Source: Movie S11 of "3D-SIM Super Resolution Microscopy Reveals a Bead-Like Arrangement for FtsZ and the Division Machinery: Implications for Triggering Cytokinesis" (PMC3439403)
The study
The authors use 3D fluorescence microscopy to examine how FtsZ, a tubulin-like protein that forms the Z ring at the bacterial division site, is arranged in Bacillus subtilis and Staphylococcus aureus, and whether this arrangement changes over time.

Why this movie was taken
It is a control for work on a temperature-sensitive division mutant that has to be filmed at 45°C. The live B. subtilis here (strain SU568) lack that mutation. They carry native FtsZ plus an inducible second copy fused to GFP, expressed at low level (0.005 mM IPTG), and were grown in PAB medium at 45°C. Grey/white signal is FtsZ-GFP; cell outlines are not labelled. Single panel: a tilted 3D view of a field of Z rings, wide-field (not super-resolution), on an OMX Blaze; the text describes these movies as deconvolved. One image every 10 s over 1 min; the file has 6 frames and no printed clock, only a colour bar marked Time. Axes are in µm (Y about 17 to 29, X about 12 to 26, Z from 0 to just over 2).

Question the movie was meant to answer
At 45°C, how is FtsZ-GFP distributed around each Z ring, and does that distribution change or stay the same over about a minute?

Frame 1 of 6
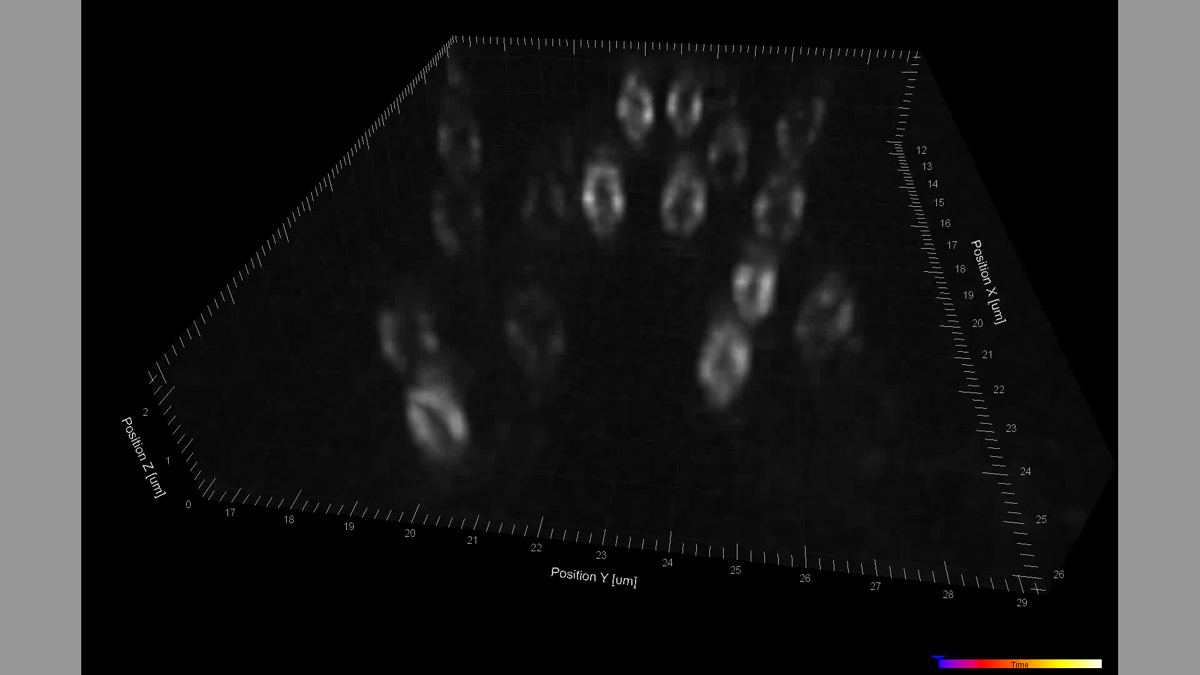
Each of these B. subtilis cells has gathered FtsZ into a Z ring, the scaffold that recruits the wall-synthesis machinery for the division septum. FtsZ binds GTP, polymerises into short filaments and is tethered under the membrane by FtsA and SepF; GTP hydrolysis lets subunits leave and rejoin. Work at lower temperatures shows ring subunits exchanging within seconds and, in later studies, filaments treadmilling around the division site. Low-level FtsZ-GFP, mixed with native FtsZ, reports where that polymer lies. Because this strain lacks the temperature-sensitive mutation, the movie tests what a normal ring does at 45°C over a minute.

Rings have assembled at this temperature: about fifteen stand in the field, roughly 1 µm across, many with a dark centre, so FtsZ lies at the cell periphery. FtsZ is unevenly distributed around most of them, with bright patches separated by dimmer stretches, and some faint rings look almost broken. Wide-field imaging cannot resolve filaments, so a dim arc may still contain FtsZ. Rings also differ in total signal, probably through assembly stage, GFP expression or depth. The brightest, nearest ring looks more closed, perhaps from its tilt or later constriction. Whether the patches move or persist needs the next frames.

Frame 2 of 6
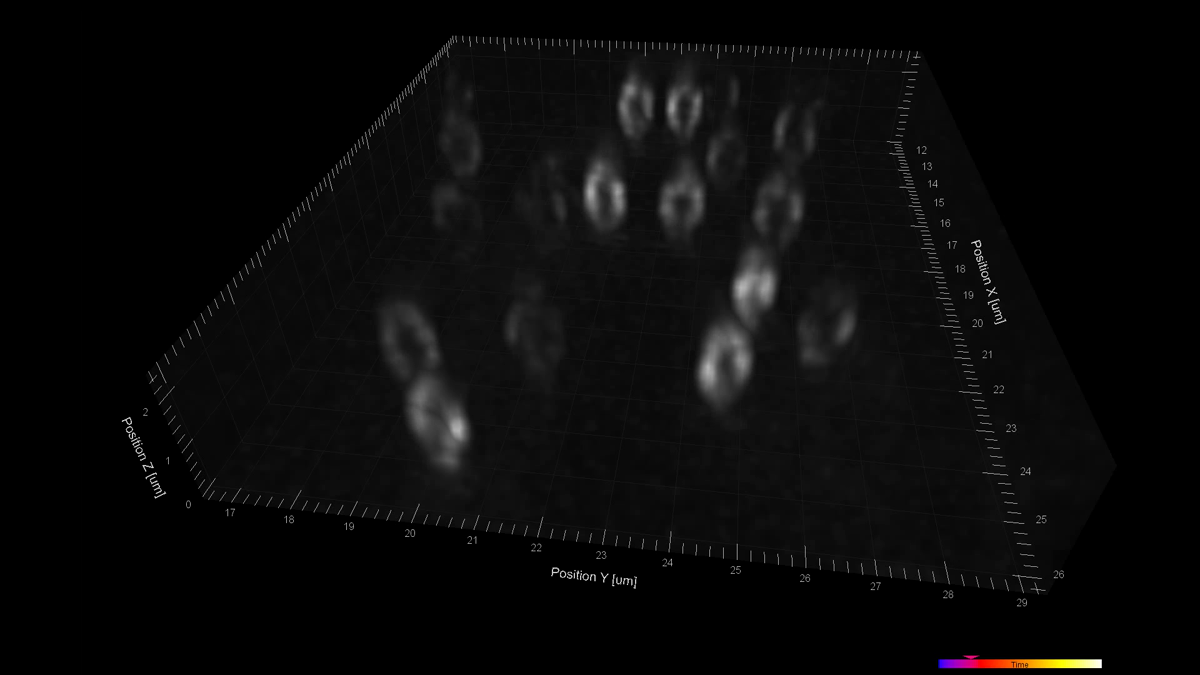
Within 10 s at 45°C, FtsZ redistributes inside the rings while the rings themselves stay put at about the same diameter. The ring just behind the nearest one, which looked broken into two arcs, now has FtsZ around most of its circumference. The nearest ring concentrates more FtsZ on the flank that was already its brightest, which gains about a third in peak signal while the ring's total hardly changes, as expected if polymer is reapportioned rather than added. The front ring of the close pair tips the other way: its strongest patch has moved from one flank to the opposite one. The rightmost ring of the near group keeps a bright arc on one flank, loses the patch at its top and gains one low on the other side.

The nearest ring and the close pair strengthen opposite flanks, which argues against one shared cause such as bleaching or refocusing, although noise and deconvolution could reshape the faint rings. The timing suits FtsZ turnover: at lower temperatures ring subunits exchange with a half-time of roughly 8 s. Filaments are probably shrinking in some places and growing in others, but 10 s sampling cannot separate this from short-range treadmilling along the ring.

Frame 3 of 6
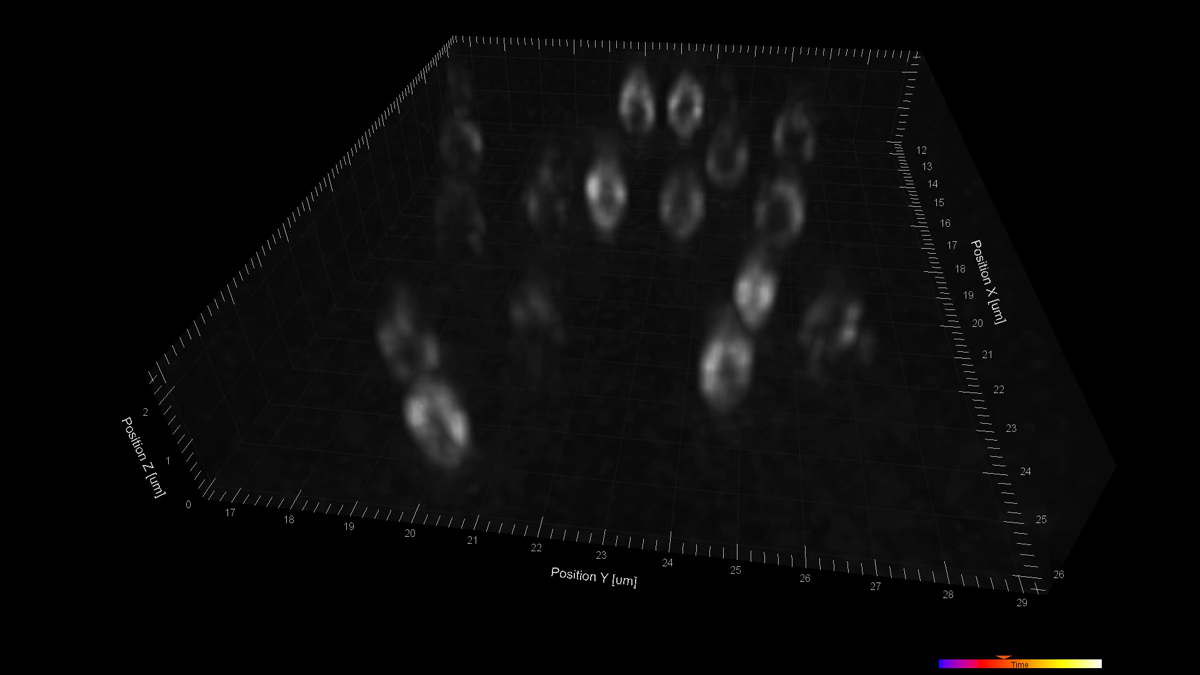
FtsZ keeps rearranging within standing rings, and the changes run both ways. The ring behind the nearest one, nearly continuous 10 s ago, is again split into patches with dim gaps, so its earlier filling-in was a passing state, not a step toward a finished ring. The nearest ring keeps its bright flank and builds a second patch of similar strength on the opposite one. In the rightmost near ring the strong arc persists on the same flank but now resolves into two bright clusters, while its other side is reduced to weaker fragments. The faint ring behind the nearest pair loses about half the signal of its lower part while its upper part holds, so it looks like a partial arc.

Noise could account for much of the change in the faintest rings, though uniform bleaching would not dim one half only. Brighter rings change too: one middle ring now has a stronger patch on one flank, while its neighbour has become dimmer and more even. Wide-field blur along Z can exaggerate flanks, though fixed optics alone would not make them vary differently between rings. No ring clearly narrows, so constriction is an unlikely cause. Probably filaments are losing and regaining subunits locally while the division site holds its position.

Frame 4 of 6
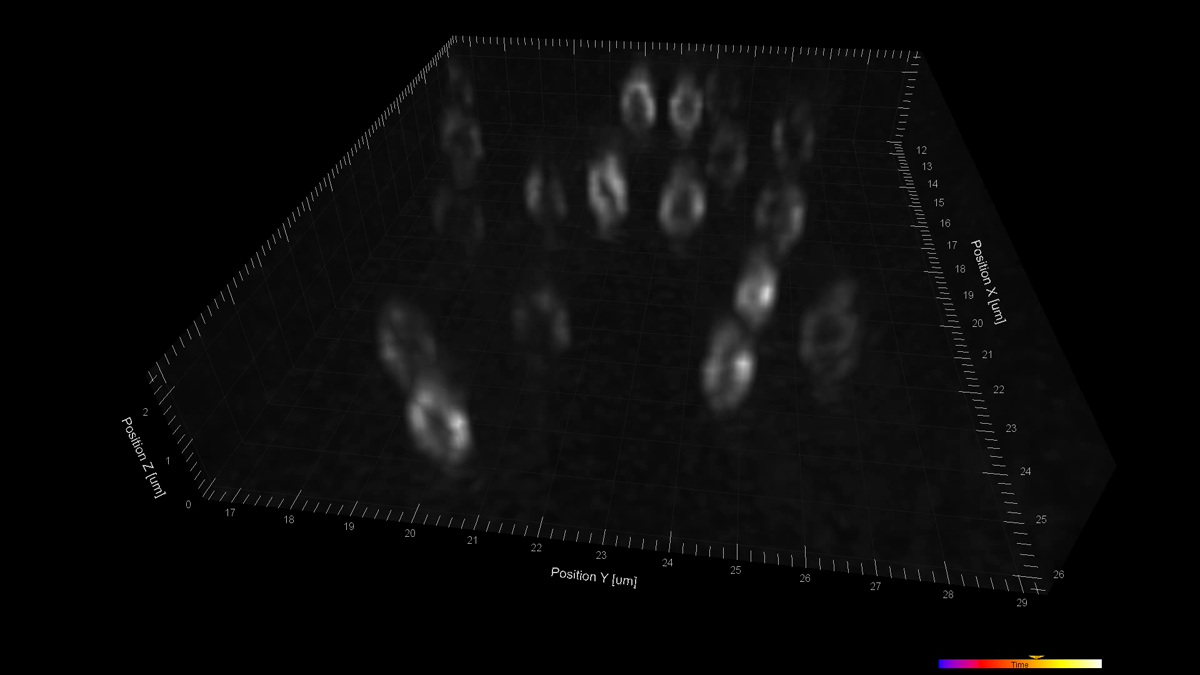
FtsZ keeps moving between parts of each ring, and the clearest case is now a bright ring, where noise is a weaker explanation. The front ring of the close pair has reversed its asymmetry in 10 s: most FtsZ lay along one flank, and now the opposite flank carries the strongest patch. The middle ring has also lost its dominant patch, and its heavier signal now lies toward the opposite, upper side of a ring that looks skewed, while its formerly dim, even neighbour has brightened and become lopsided. That gain cannot be bleaching, and may reflect FtsZ recruited from the cytoplasmic pool.

Patchiness is reversible too: the rightmost near ring has traded its patches for a dim, nearly continuous band. Several rings, including both of the close pair, now favour the same flank, so imaging may contribute, but a faint ring farther back favours the opposite one. In B. subtilis grown at up to 37°C, FtsZ filaments treadmill at a median of about 27 nm/s (PMC8079713), or some 0.3 µm in 10 s, whereas the two flanks lie about 1.5 µm apart around the ring. Unless treadmilling is several times faster at 45°C, one patch is unlikely to have travelled across; disassembly on one flank and assembly on the other is the likelier reading. Ring positions and diameters still hold.

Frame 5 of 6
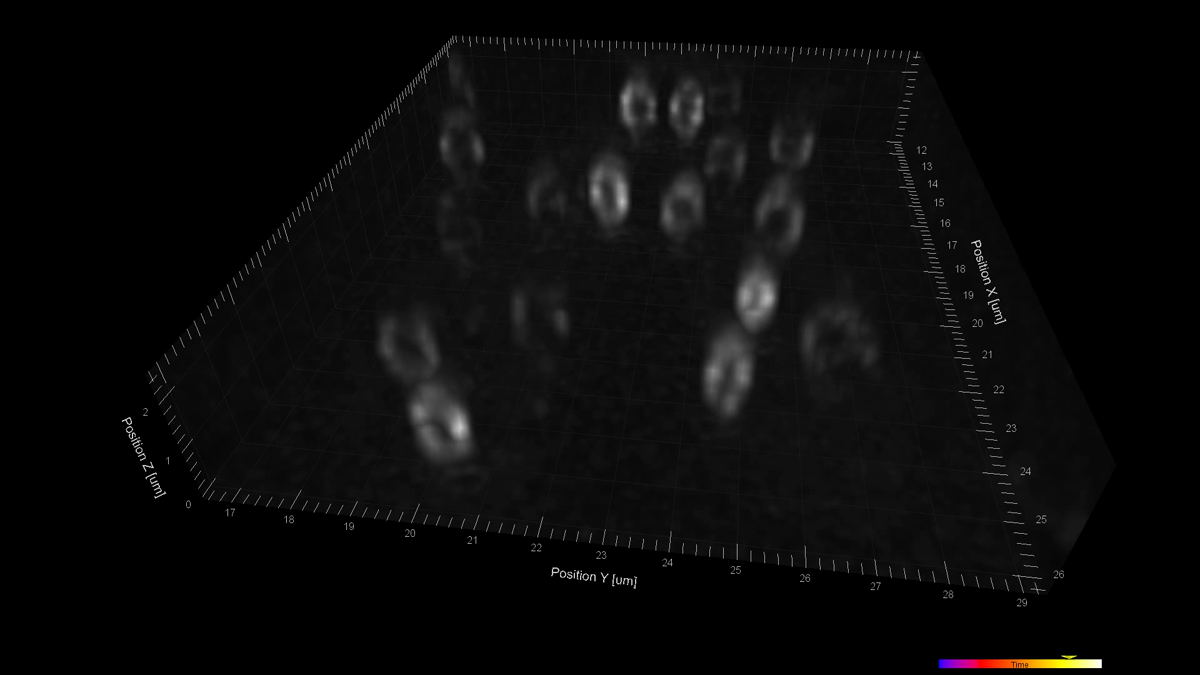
FtsZ patches in the rings prove short-lived, though not all to the same degree. The front ring of the close pair has lost the strong flank patch it gained 10 s ago and now carries FtsZ more evenly, with weaker patches on both flanks and at its base. Its partner has gone from one dominant patch to two opposing ones, while the nearest ring keeps its brightest flank. In the far pair, the left ring has shifted its FtsZ to the opposite flank. That is the same direction as the close pair, so a shared imaging bias in the previous frame could contribute, but the nearest and middle rings and the other ring of the far pair do not follow.

The middle ring, distorted and broken before, is now a smooth closed oval, while its neighbours on both sides have dimmed. Local loss and regain of polymer probably explains this, perhaps with filaments moving between samples; bleaching may add to the dimming, and slight cell motion to the middle ring's earlier shape. The rightmost near ring is patchy again. No ring clearly constricts.

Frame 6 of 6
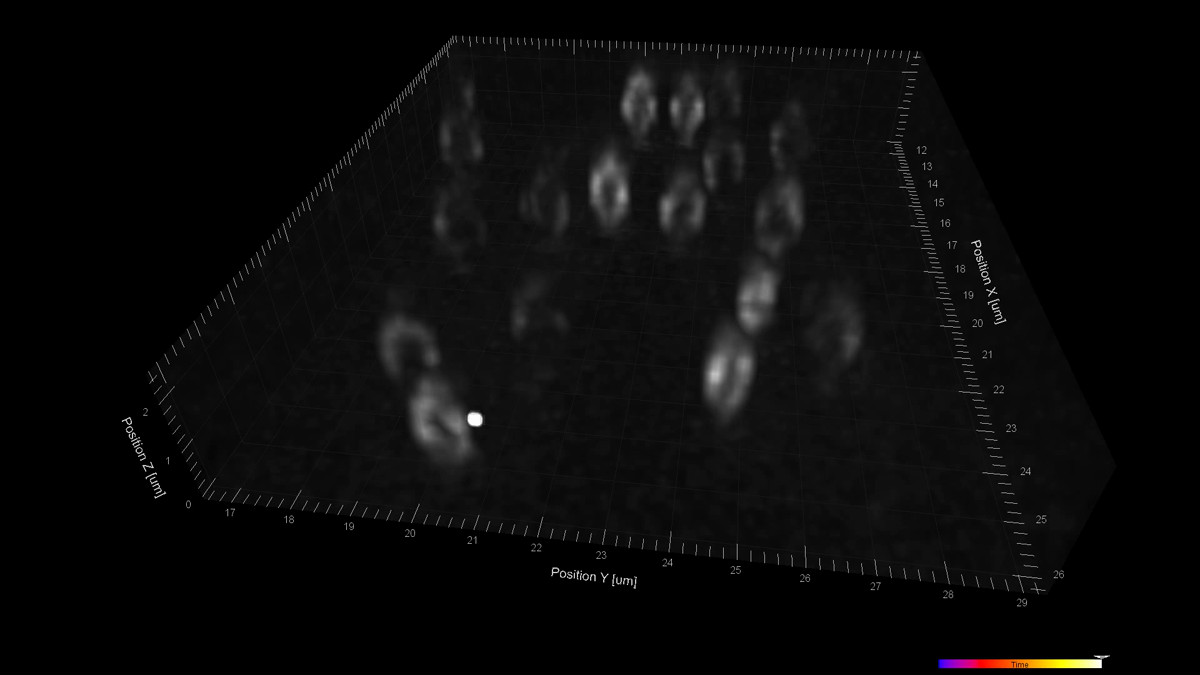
Even the patch that had lasted longest now disperses: the nearest ring loses its bright flank and carries FtsZ more evenly, so that patch was slower to turn over rather than fixed. The sharp, saturated dot beside this ring is probably a software time marker, not FtsZ. The front ring of the close pair, nearly even 10 s ago, has regained a strong patch on one flank, a gain bleaching cannot explain. Its partner's two side patches have given way to FtsZ above and below a dim band, and the rightmost near ring has concentrated its FtsZ mainly into one flank arc.

Across the movie, normal cells at 45°C keep their Z rings in place without clear constriction while FtsZ density around them stays uneven and shifts within 10 s. Continual subunit exchange, probably with filament treadmilling, would explain a stable division site built from changing polymer, though the faint rings remain weak evidence. Heat alone therefore does not visibly freeze or dismantle these rings.

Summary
FtsZ polymerises under the membrane into the Z ring, which recruits the septum-building machinery. Other work shows that GTP hydrolysis keeps subunits exchanging with the cytoplasm within seconds, so a ring can persist while its polymer is replaced. Here, about fifteen rings roughly 1 µm across were present at 0 s, most with FtsZ spread unevenly around them. By 10 s, a broken-looking ring had nearly filled in, the nearest ring had strengthened its brighter flank, and the front ring of the close pair had tipped its FtsZ toward one flank. At 20 s the first ring had split again and the nearest ring was bright on both flanks. At 30 s the close pair's front ring had shifted its FtsZ to the opposite flank. That patch faded by 40 s, and the flank that had led at 10–20 s was strong again by 50 s, when the nearest ring's bright flank dispersed. Ring sites stayed put, with no clear constriction, and summed ring signal fell only by roughly a tenth. Local subunit exchange, probably with treadmilling over shorter distances, would explain this, but the movie does not show the mechanism directly.

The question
At 45°C, FtsZ-GFP is uneven around most rings, and its distribution changes within 10 s while the rings persist. Patches appear, fade and sometimes return over the 50 s between first and last frames. The movie answers clearly for the brighter rings: frames 3–6 show the close pair's front ring reversing, evening out and returning to its first flank, and frames 5–6 show the nearest ring losing a patch present from the start. For faint rings it answers only partly, because noise, bleaching and deconvolution could alter them; several rings also lean the same way at 30 s, so some shared imaging effect is possible. Wide-field resolution cannot prove that dim stretches are true gaps. Sampling every 10 s cannot tell short patch movements from local disassembly and regrowth, but a flank-to-flank swap, about 1.5 µm around the ring, is too far for one patch at the median 27 nm/s measured in cells grown at up to 37°C (PMC8079713). Speed at 45°C is not measured here.

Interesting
1. Patch lifetimes differ. The nearest ring had the same bright flank from 0 to 40 s, while the close pair's front ring changed sides at 10, 30 and 50 s. Ring maturity or filament bundling could slow turnover. Confidence is low to moderate. Faster imaging with a septum-synthesis marker, plus FRAP per ring, would test it.

2. Some rings stand in files a few micrometres apart, as in chained cells, yet neighbours often rearrange differently. Each division site probably controls its own polymer. Confidence is low to moderate for independence, because the close pair often shifted together, and low for chaining, since outlines are unlabelled. A membrane dye and correlation of intensity around neighbouring rings would test both.

3. A faint ring behind the nearest pair is reduced to a partial arc by 20 s and stays so. Its lower half loses about half its signal in one 10 s step while its upper half holds, which uniform bleaching would not produce. It could be an unstable early ring losing polymer, or noise and a small focus change in a weak ring. Confidence is low. Longer, gentler imaging with fixed-cell controls, and a second early ring protein such as FtsA or ZapA, would distinguish these.

